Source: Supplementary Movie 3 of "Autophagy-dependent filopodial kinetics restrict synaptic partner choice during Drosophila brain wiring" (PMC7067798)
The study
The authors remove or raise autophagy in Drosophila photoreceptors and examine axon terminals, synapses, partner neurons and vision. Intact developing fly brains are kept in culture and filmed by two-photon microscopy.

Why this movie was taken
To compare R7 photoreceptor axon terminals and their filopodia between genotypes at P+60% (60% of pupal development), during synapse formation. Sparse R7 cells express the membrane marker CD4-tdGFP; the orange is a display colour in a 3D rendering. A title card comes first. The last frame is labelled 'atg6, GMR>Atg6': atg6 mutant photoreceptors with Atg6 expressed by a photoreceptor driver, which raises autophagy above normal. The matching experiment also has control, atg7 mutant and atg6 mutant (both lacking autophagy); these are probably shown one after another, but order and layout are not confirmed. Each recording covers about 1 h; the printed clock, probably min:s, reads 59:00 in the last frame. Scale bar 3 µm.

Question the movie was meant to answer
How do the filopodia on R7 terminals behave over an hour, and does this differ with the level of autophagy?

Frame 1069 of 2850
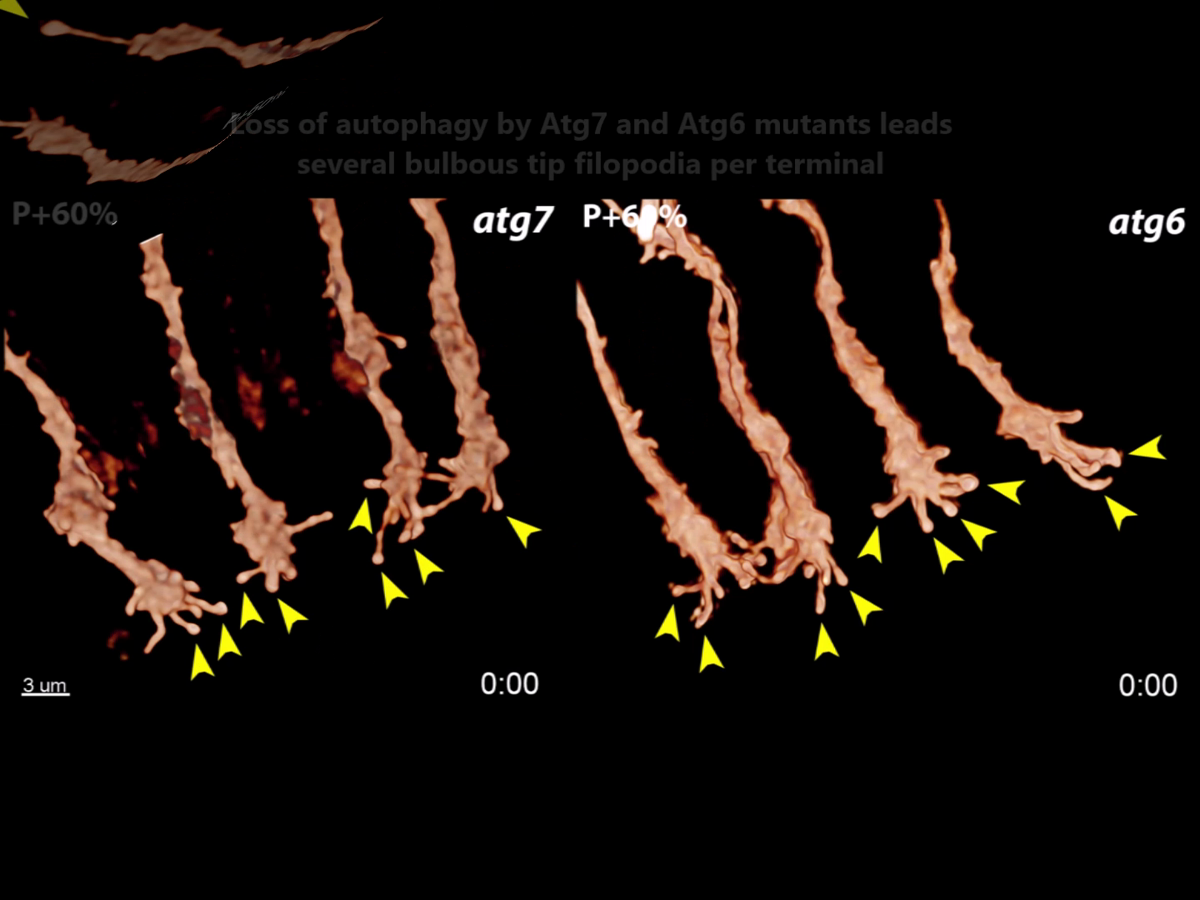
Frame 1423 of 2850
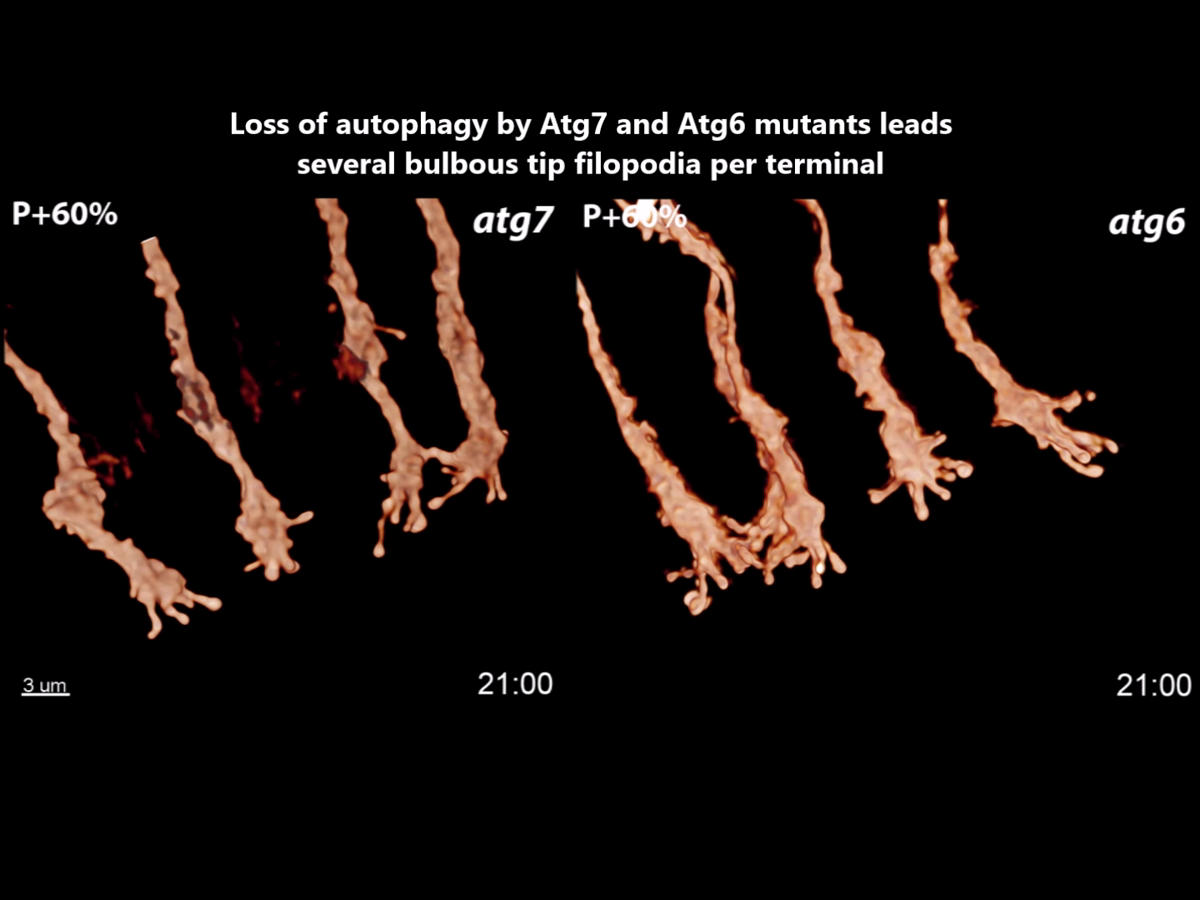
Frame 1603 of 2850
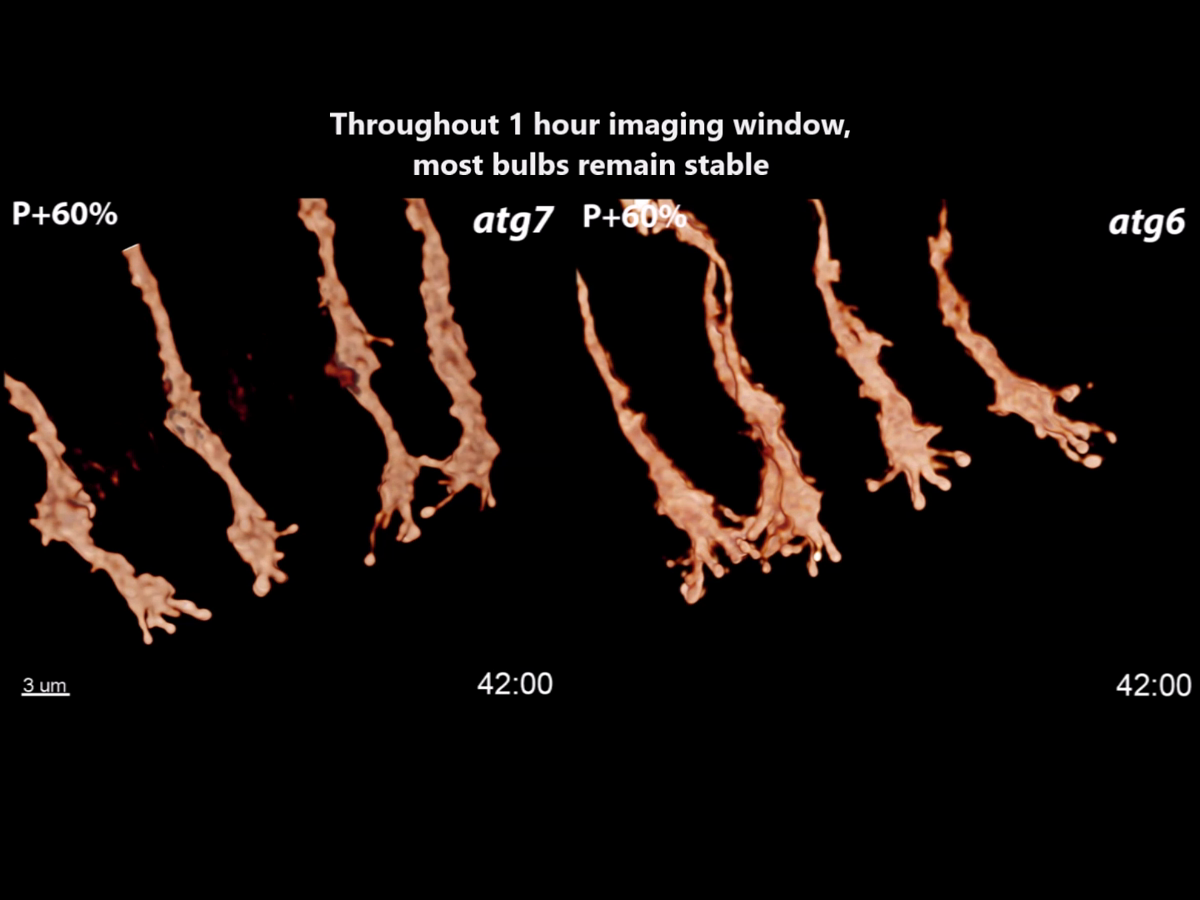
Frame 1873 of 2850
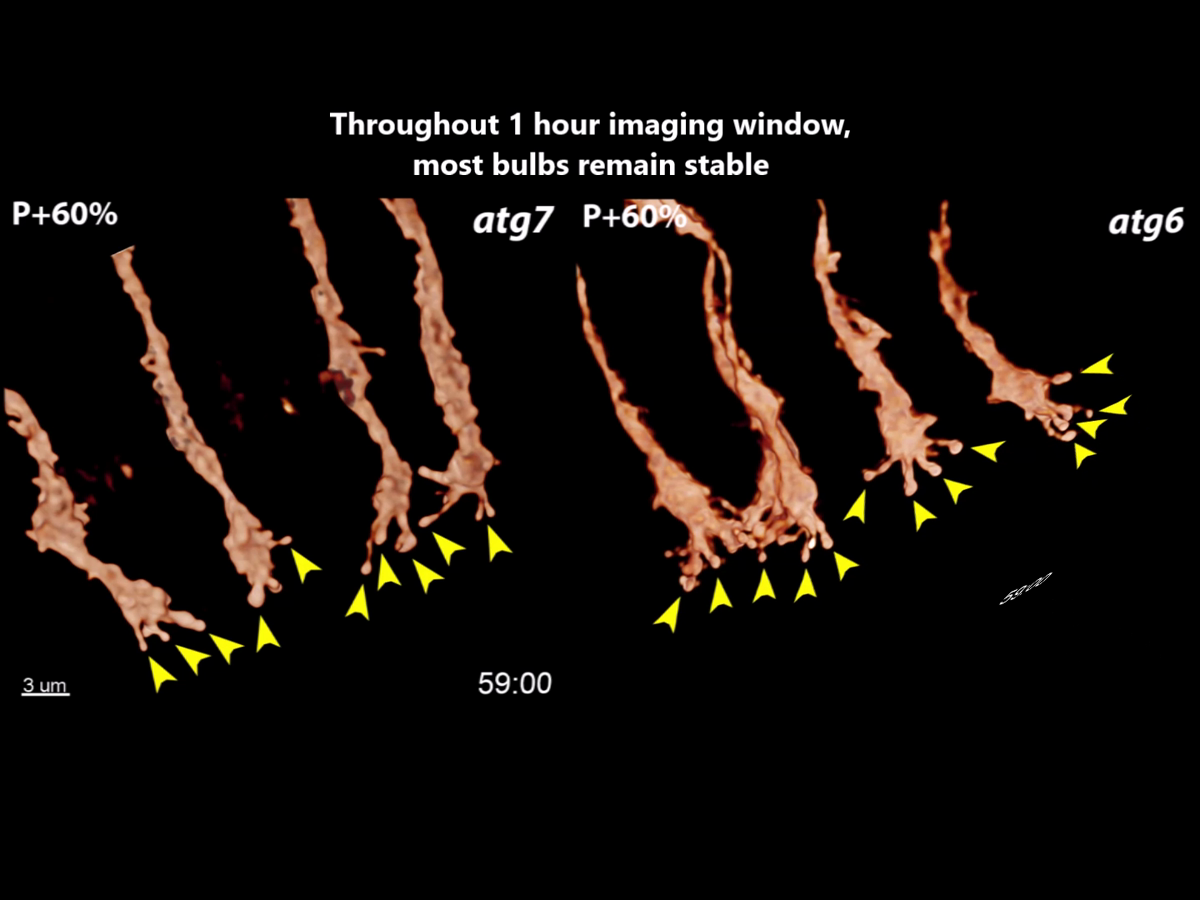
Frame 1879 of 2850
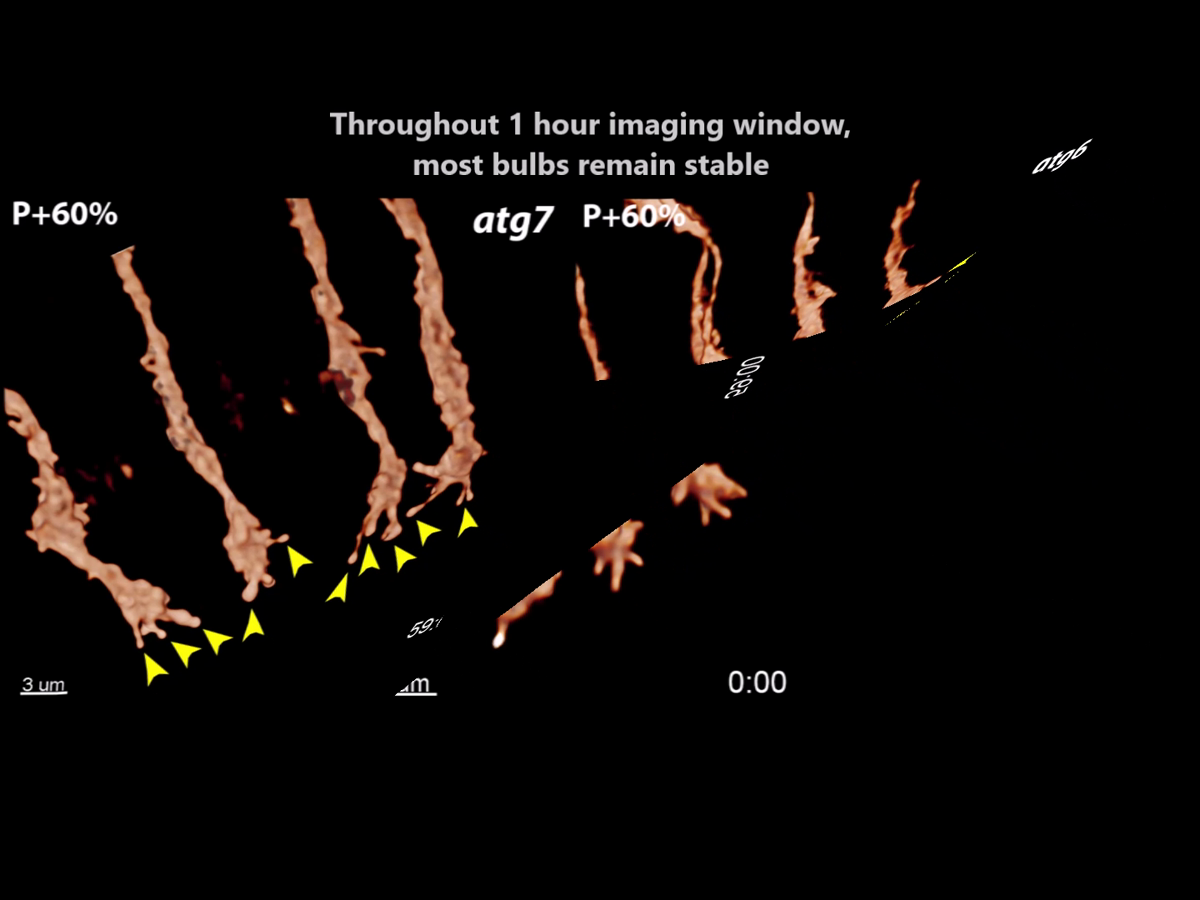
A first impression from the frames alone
Terminals without autophagy may gain candidate contacts during the hour, beyond keeping those they had. Seen: the rightmost atg6 terminal has two marked tips at 0:00 and four at 59:00. Total arrowheads also seem to rise in both mutant groups, even though two marked atg7 bulbs are lost. The caption says only that most bulbs are stable. Inference: if capture continues while loss is rare, bulbs should accumulate, so the excess would reflect net gain over time and not one early overshoot. A control terminal, by contrast, loses each extra bulb it makes. Caveat: the authors placed the arrowheads, and some tips marked at the end were already present but unmarked at the start.

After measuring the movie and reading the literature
Most "new" contacts were on existing filopodia
In eight fly photoreceptor endings lacking autophagy, the authors' arrowheads rise from 18 to 23 over an hour, but at least 6 of the 8 newly marked tips lie on filopodia already there at the start and three marked tips are lost or unmarked, so the movie does not show a clear build-up.

The blind per-minute count that would decide this needs raw stacks, which I do not have. What follows rests on eight mutant endings in one projected view.

R7 axon endings put out filopodia, a few of which swell at the tip and are held as likely sites of synapse formation. Endings without autophagy hold more of them. The first reader asked whether they also gain them during the hour.

The arrowhead rise is real: 18 to 23 over eight endings, 10 to 13 in atg6 and 8 to 10 in atg7. It is a sum of eight marks added and three removed. Traced back, six of the eight added marks lie on filopodia visible at 0:00, including both in the rightmost atg6 ending. One atg6 bulb appears by 1:00 and one atg7 stub becomes a bulb later. Two marked atg7 tips vanish, one atg6 tip shrinks, and an unmarked atg6 finger shrinks away.

Existing filopodia need not be bulbs, so I measured tip against neck. At 0:00, 14 of 18 marked tips pass a 1.5 ratio. Of the four unmarked, pre-existing tips that can be scored, one or two pass at 0:00, depending on threshold, and four of four pass one minute later. This favours uneven marking, but the measure is noisy and marked tips flip too. Conversion of up to three thin filopodia into bulbs remains possible. In the rightmost upper finger the neck thins as the panel dims (Spearman 0.66) and the tip ends no wider; other kept tips do not show general neck thinning, so rendering is not the main cause.

The paper is mixed. Fig. 5c shows one atg7 ending going from two marks to three, which is against my reading. Fig. 5d (one atg6 ending) and Supplementary Fig. 5c (two endings) stay flat. Fixed atg6 endings gain about half a bulb between P60 and P70, well below the marked rate. The fitted rates balance, but the fit assumes this. They also imply that a chance change of about three over four endings is ordinary.

I conclude, at about 75%, that marking and turnover explain the rise; true net accumulation is about 15%. The nearest paper is the source itself, which gives number, lifetime and rates. A time course per ending is missing there, and this movie cannot supply it. Why autophagy loss raises bulb number was not tested here.

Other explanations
1. True net accumulation within the hour: about 15%. For: marks 18 to 23; Fig. 5c 2 to 3; at least one new atg6 bulb. Against: pre-existing tips, removed marks, flat Fig. 5d and Suppl. Fig. 5c, slow P60-P70 slope; with the paper's rates a chance spread of about 3 bulbs over four endings is expected, so +3 and +2 are not distinguishable from no change.
2. Conversion of existing filopodia into bulbs, matched by losses (part of turnover, compatible with the best explanation): likely for 1 to 4 tips. For: atg7 stub becomes a bulb; ratio rises in 3 of 4 scorable tips between 0:00 and 59:00 at threshold 110. Against: tips barely widen in 2 of these 3 (11 to 11, 7 to 7.5 px); ratios jump within one minute.
3. Rendering or bleaching as the main cause: about 10%. For: whole-panel area step and neck 0.66 in one finger. Against: no general neck thinning in kept tips; cannot explain tips that appear or vanish.

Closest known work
PMC7067798 (opened; the source) is nearest: same experiment, bulb number, lifetimes and formation/loss rates, and one atg7 example that gains a bulb (Fig. 5c). Left unreported: bulb number against time per ending, which this movie cannot supply. PMC4728134 (opened, passages): late bulbous, stable R7 filopodia in wild type; no autophagy mutants. PMC10472837 (opened): summary of stabilised synaptogenic filopodia without autophagy; no time course. Ozel et al. 2019 Dev Cell was not found in the search and not opened.

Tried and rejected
Withdrawn from my first version: that Fig. 5c is flat (it goes 2 to 3), and that pre-existing filopodia means pre-existing bulbs (only 1-2 of 4 scorable at 0:00). Withdrawn as general: dimming thins necks; it holds for one finger only. The width ratio is unreliable for overlapping fingers (2 of 6 tips, some marked ones). Seeds for the end of atg6 ending 3 were misplaced in a check and redone in a check. Component counts in a check are affected by arrowheads and were not used. Positive check: the same tracking by eye sees a control side bulb appear by 20 min, return by 48 min and end as an unmarked spike.

